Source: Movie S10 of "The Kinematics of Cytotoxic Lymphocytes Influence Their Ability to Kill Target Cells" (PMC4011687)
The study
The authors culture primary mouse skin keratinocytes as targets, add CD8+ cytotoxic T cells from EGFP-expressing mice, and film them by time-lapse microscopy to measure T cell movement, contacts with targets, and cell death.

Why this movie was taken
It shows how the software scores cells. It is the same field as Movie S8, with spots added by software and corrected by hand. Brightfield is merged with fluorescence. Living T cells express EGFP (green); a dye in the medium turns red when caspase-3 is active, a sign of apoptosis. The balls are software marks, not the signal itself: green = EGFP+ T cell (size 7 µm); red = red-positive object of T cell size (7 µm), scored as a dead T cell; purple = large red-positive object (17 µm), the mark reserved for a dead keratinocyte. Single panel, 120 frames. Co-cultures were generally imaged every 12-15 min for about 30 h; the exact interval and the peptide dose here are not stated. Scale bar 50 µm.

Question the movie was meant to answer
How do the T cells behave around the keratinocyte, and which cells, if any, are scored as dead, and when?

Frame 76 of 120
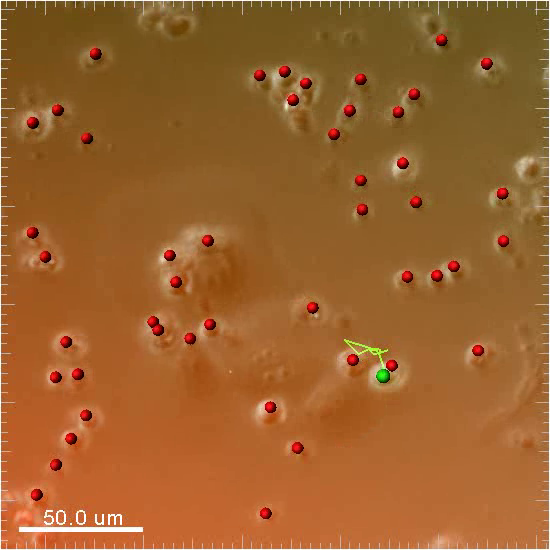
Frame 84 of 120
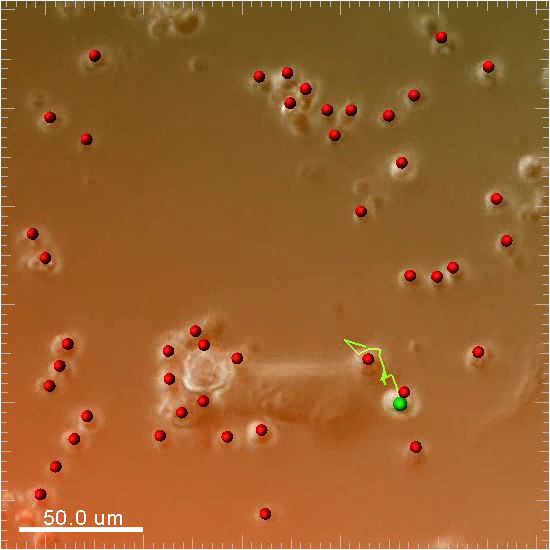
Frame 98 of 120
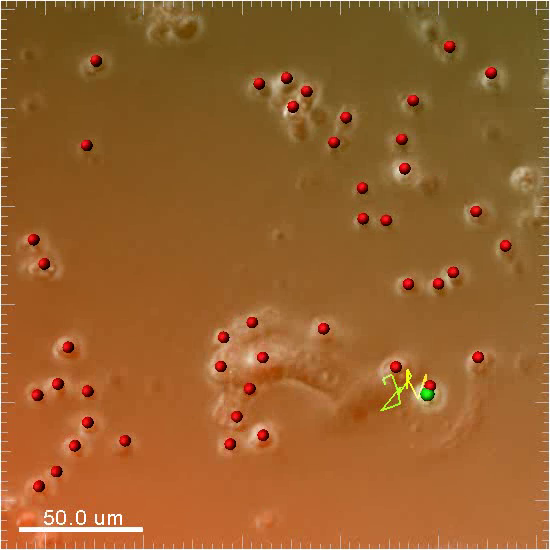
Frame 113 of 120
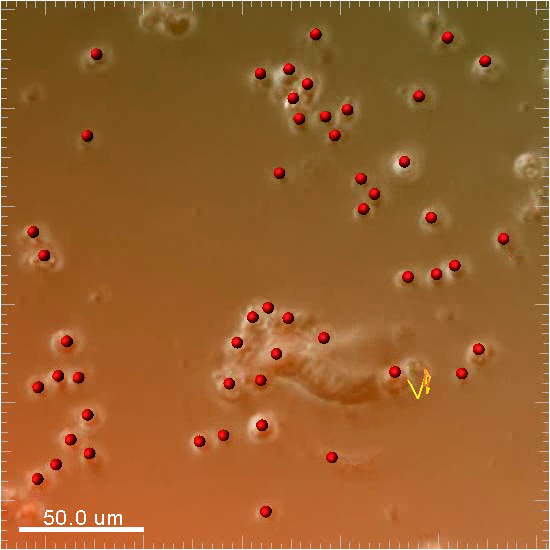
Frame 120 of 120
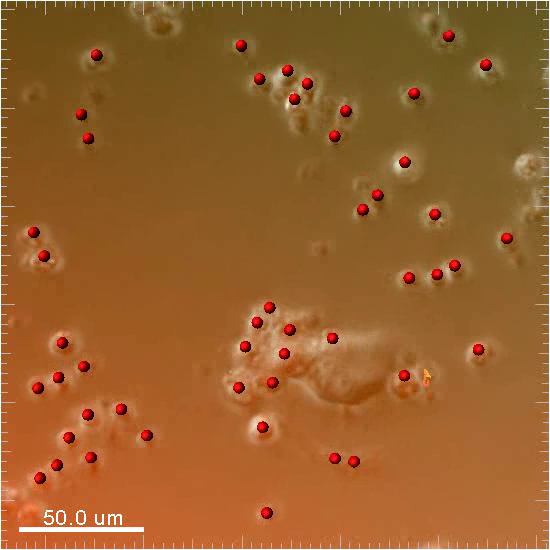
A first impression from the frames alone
The large caspase signal stays regional: partial death, a second cell, or captured corpses. Frames: the signal grows in the corpse-laden trailing mass but not in the adjoining nucleated part, even when that part thickens into a lobe. Knowledge: executioner caspase activation normally spreads through a whole cell in minutes. Inference: persistent restriction for about 35 frames argues against simple whole-cell apoptosis of one keratinocyte. Two keratinocytes, a local dye-retaining compartment, fused or engulfed apoptotic T cell material, or extra optical depth remain possible. The dark thick lobe makes thickness alone less attractive.

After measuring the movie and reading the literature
Half-red cell pair: one dying, one dark
The death signal looks confined to one half of a cell, but the earlier frames point to two neighbouring skin cells: one rounds up, blebs and turns red, and the other, with its own nucleus, stays dark to the end of the film.

What cannot be tested comes first: there is no membrane label, no nuclear label in the dying body and no keratinocyte-only caspase reporter. The conclusion rests on shape and timing in one pair of cells.

The contrast is real. On the red-only movie, with the illumination gradient removed, the core of the mass climbs from 0.5 grey levels at frame 82 to 33.5 at frame 86 and 66 at frame 120. The adjoining nucleated lobe averages 0.8, SD 2.4, within the range of empty patches. It does drift up by about 4 grey levels; nine of ten empty patches drift less, one more. A faint late signal in the lobe is therefore open.

The puzzle mostly dissolves in the earlier frames. Over frames 60-80 a granular body lies about 50 um from the other cell's nucleus and has its own broad lamella, which is gone at frame 81. At frame 82 a refractile sphere about 22 um wide stands nearer the neighbour; it blebs at 84-85 and becomes a smooth red body from 86. That is the usual course of apoptosis in a whole spread cell. The neighbour's nucleolar pattern can be followed through the event, but it is not still: it shifts 5-9 um as the other body moves about 29 um, so the two were linked. I put two keratinocytes, one killed and one dark, at about 88% (1 of 1 pair). One cell with a dying rear, about 5%, is not strictly excluded.

Captured T cell corpses are a real contributor: they lodged there from frame 13 and form the lumpy red rim. As the whole explanation they are less likely. The red core is 15-22 um wide at half maximum, against 6-9 um for loose corpses, but only 8-11 um at the 75% level, and merged corpses could widen it.

In Movie S1, 2 of 2 touching pairs I could identify look alike: one round cell turns red, its neighbour stays dark. S7 was too coarse, and S4, without T cells, showed no such event in eight frames.

The paper reports the killing and colour change (captions S8, S9), and Figs 1 and 2A already show red keratinocytes beside pale ones. In S10 the mass bears about 5-10 small red balls and no purple ball was seen, which could mislead a viewer. What remains is the 26 um travel of the red mass with its dark partner: seen, cause untested. Overall, most likely an ordinary single-cell death beside an unlabelled neighbour.

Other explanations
1. One large keratinocyte with a dying, retracted rear or regionally confined caspase: about 5%. For: mass and lobe stay attached, move together from f86, and the nucleus shifts when the rear collapses; S8 caption is singular. Against: separate lamella lost alone, complete blebbing sphere, dark partner for 34 frames.
2. Red mass made only of captured or engulfed T cell corpses: about 6% as the whole explanation, near certain as a contributor. For: corpses accumulate from f13 and surround the mass; at the 75% level the red core is only 8-11 um wide, not far above corpse size. Against: at half maximum it is 15-22 um across, against 8-9 and 6-7 um for two loose corpses, though touching corpses may be merged into that width; its core was near 0 at f82, and corpses were already red.
3. Background, thickness or refraction artefact: about 1%. For: gradient, dark lens crescents. Against: survives fitting; the thick lobe is not red.
4. Lobe also dying, but late or by a caspase-independent route: about 12%, not exclusive of the two-cell explanation. For: it thickens at f106-120 and its red trend is slightly upward. The movie ends.

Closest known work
Nearest: PMC4011687 (source, opened in full). Individual KC die and turn red after long CTL attachment; the S1 caption gives colour change then blebbing (here rounding and blebbing come before the strong red). Left as new: only that this pair's apparent half-cell signal resolves into two cells, and that S10 lacks the purple mark. That is a clarification, not a finding.
PMC5814191 (opened at keyword passages): same group, dye and assay with E7 keratinocytes; no paired-neighbour analysis found in the passages.
PMC5520949 (opened at keyword passages): IFN-gamma from effectors not sufficient to kill bystanders, judged by lack of KC death without peptide. Different test: here all KC may carry peptide.
PMC3121597 (abstract opening only): sensors for local caspase activation in neurites and soma; different cell type.
PMC11237086 (abstract opening only): apoptotic trigger waves in Xenopus extract; background only.

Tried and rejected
A median-filter background made the lobe look darker than background; a polynomial surface fitted with the cell masked removed that, so no claim of a darker lobe. One lobe ROI at f100 fell on the mass edge (12.9) and was moved. My earlier statement that the neighbour's nucleus "stays put" was wrong: template matching shows a 5-9 um shift. Drift as the cause of the later mass movement: rejected. Global brightening: not enough. Half-maximum widths at f83-85 (31-34 um) are unusable because the core is too dim. First script failed on an import.

